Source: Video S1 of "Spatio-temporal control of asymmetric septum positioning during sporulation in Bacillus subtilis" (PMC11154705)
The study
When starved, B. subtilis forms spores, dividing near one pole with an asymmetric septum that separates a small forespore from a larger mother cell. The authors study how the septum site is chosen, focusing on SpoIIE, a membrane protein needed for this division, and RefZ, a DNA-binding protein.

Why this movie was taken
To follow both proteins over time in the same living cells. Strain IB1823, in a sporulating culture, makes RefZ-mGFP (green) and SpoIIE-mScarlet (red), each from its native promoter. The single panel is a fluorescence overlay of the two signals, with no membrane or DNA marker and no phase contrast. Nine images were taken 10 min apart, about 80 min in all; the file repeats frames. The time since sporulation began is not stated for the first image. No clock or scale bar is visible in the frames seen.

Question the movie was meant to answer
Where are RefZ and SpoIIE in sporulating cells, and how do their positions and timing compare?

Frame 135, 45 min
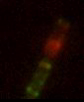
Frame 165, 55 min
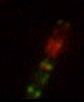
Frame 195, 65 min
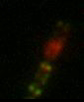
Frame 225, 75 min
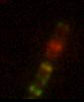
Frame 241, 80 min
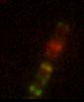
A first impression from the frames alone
Two RefZ sites resolve at opposite ends, but only one becomes a SpoIIE-rich band. Seen: RefZ lies in a pair across the width at the far end from 45 min and near the neighbour by 65 min. The near pair becomes one continuous band with SpoIIE by 75 min, while the far pair stays as two foci with weak SpoIIE on both. Established: sporulating cells can assemble Z-rings at both poles, and normally one divides first. Inference: the two foci could be edges of a ring seen edge-on, with the near site filling in as a disc or septum while the other is held back. RefZ pairs without a strong SpoIIE partner suggest that RefZ alone does not determine which pole wins; SpoIIE amount might.

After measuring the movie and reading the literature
Unequal SpoIIE at two cell ends is known
In one sporulating bacterium the proteins RefZ and SpoIIE gather near both ends but SpoIIE is stronger at one, a pattern that fits the known second, lagging division site and is already visible in a figure of the source paper.

What cannot be tested comes first: the movie has no membrane, FtsZ or DNA marker, so no septum and no winning pole is seen. One cell was measured, over nine images.

A starving B. subtilis cell can prepare division sites near both poles and normally uses one. In the lower cell RefZ gathers at both ends. At the far end it is a pair across the width in 4 of 4 images from frame 135, with valleys of 0.55-0.74 of the lower peak. At the near end RefZ and SpoIIE form one band. The two ends carry similar RefZ, while SpoIIE is 1.4-1.8 times higher at the near end.

Two parts of the reader's account fail or weaken. The near site does not begin as a pair and fill in: RefZ is single-peaked in 4 of 5 images and SpoIIE in 5 of 5. And the two red spots at the far end are poor evidence by themselves. Diffuse red combined with the real green foci, passed through colour compression, gave equal or stronger contrast in 3 of 4 images. Far red is nevertheless brighter than any simulated level in 4 of 4 images, and the separate SpoIIE row of Fig. 5C shows a true second site in 1 of 3 cells.

SpoIIE at the near end rises above the neighbour's haze in images 3-4, while RefZ becomes clearly concentrated, at both ends, in image 5. That is a lead of 10-20 min. By eye it also holds in two of three cells of Fig. 5C, but not in the top one.

The best reading is ordinary: a leading polar division site and a lagging second one. SpoIIE 'to a limited extent at a second polar divisome near the distal cell pole' is published (PMC4714977), and the site has been described as a backup later dissolved (PMC8192124). The source paper draws rings at both ends (Fig. 8), and Fig. 5C displays the same pattern without comment.

What is left as new is small: RefZ also marks the lagging site. RefZ of at least equal strength there is not a rule: it holds in 1 of 5 cells and is weaker in the other four. The far pair may also be RefZ on DNA near the origin, as suggested for earlier polar foci (PMC6657595). That SpoIIE amount picks the pole is an untested inference.

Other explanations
1. Far RefZ pair is RefZ on DNA near the origin, not a ring. About 20%. For: earlier polar RefZ-GFP foci are thought to be RefZ bound to its motifs (PMC6657595). Against: the spots sit across the width, with some SpoIIE, a membrane protein, at that end. No oriC label; not excluded.
2. Far red is wholly green leakage. About 10%. For: simulation reproduces the two-spot contrast in 3 of 4 images. Against: observed far red is brighter than every simulated level in 4 of 4 images; Fig. 5C's separate SpoIIE row shows a second site in one cell.
3. Band versus pair reflects tilt, focus or low resolution (cell about 10-14 px wide), both sites being the same kind of structure. About 40%, compatible with the best explanation. Fig. 5A,B shows RefZ as separate membrane-side clusters.
4. Near SpoIIE excess is haze from the upper neighbour. About 5% for later images, but not separable in images 1-2. Against: near red 57-64 vs 20-23 in the gap from frame 165.

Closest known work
PMC4714977 (opened), nearest: SpoIIE mainly in the forespore and to a limited extent at a second polar divisome near the distal pole. Same: unequal SpoIIE at two ends. Differs: no RefZ.
PMC8192124 (opened): second polar division site as a backup, later dissolved. Same: two sites, one used. Differs: no RefZ in the passage read.
PMC6657595 (opened): polar RefZ-GFP foci before division, probably on DNA. Differs: said to become less apparent as division starts.
PMC11154705 (source, opened): Fig. 5C shows the pattern without comment.
PMC7327415, PMC10780868 (opened by keyword): no match found.
Left as new: only an explicit statement that RefZ also marks the lagging site.

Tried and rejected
Near pair becoming a band: dip in 1 of 5 images. SpoIIE at the near end 'from the first image': dropped, not above haze in images 1-2. RefZ at least equal at the lagging end as a rule: holds in 1 of 5 cells. SpoIIE always ahead of RefZ: lower cell yes; Fig. 5C middle and bottom cells by eye yes, top cell no, where RefZ is bright while SpoIIE is faint at 20 min; upper cell cannot be scored. Two red spots as independent proof of SpoIIE foci: rejected by simulation. Site spacing falls from about 29 to 26 px, cause unknown. The first RefZ localisation paper was not found by search.

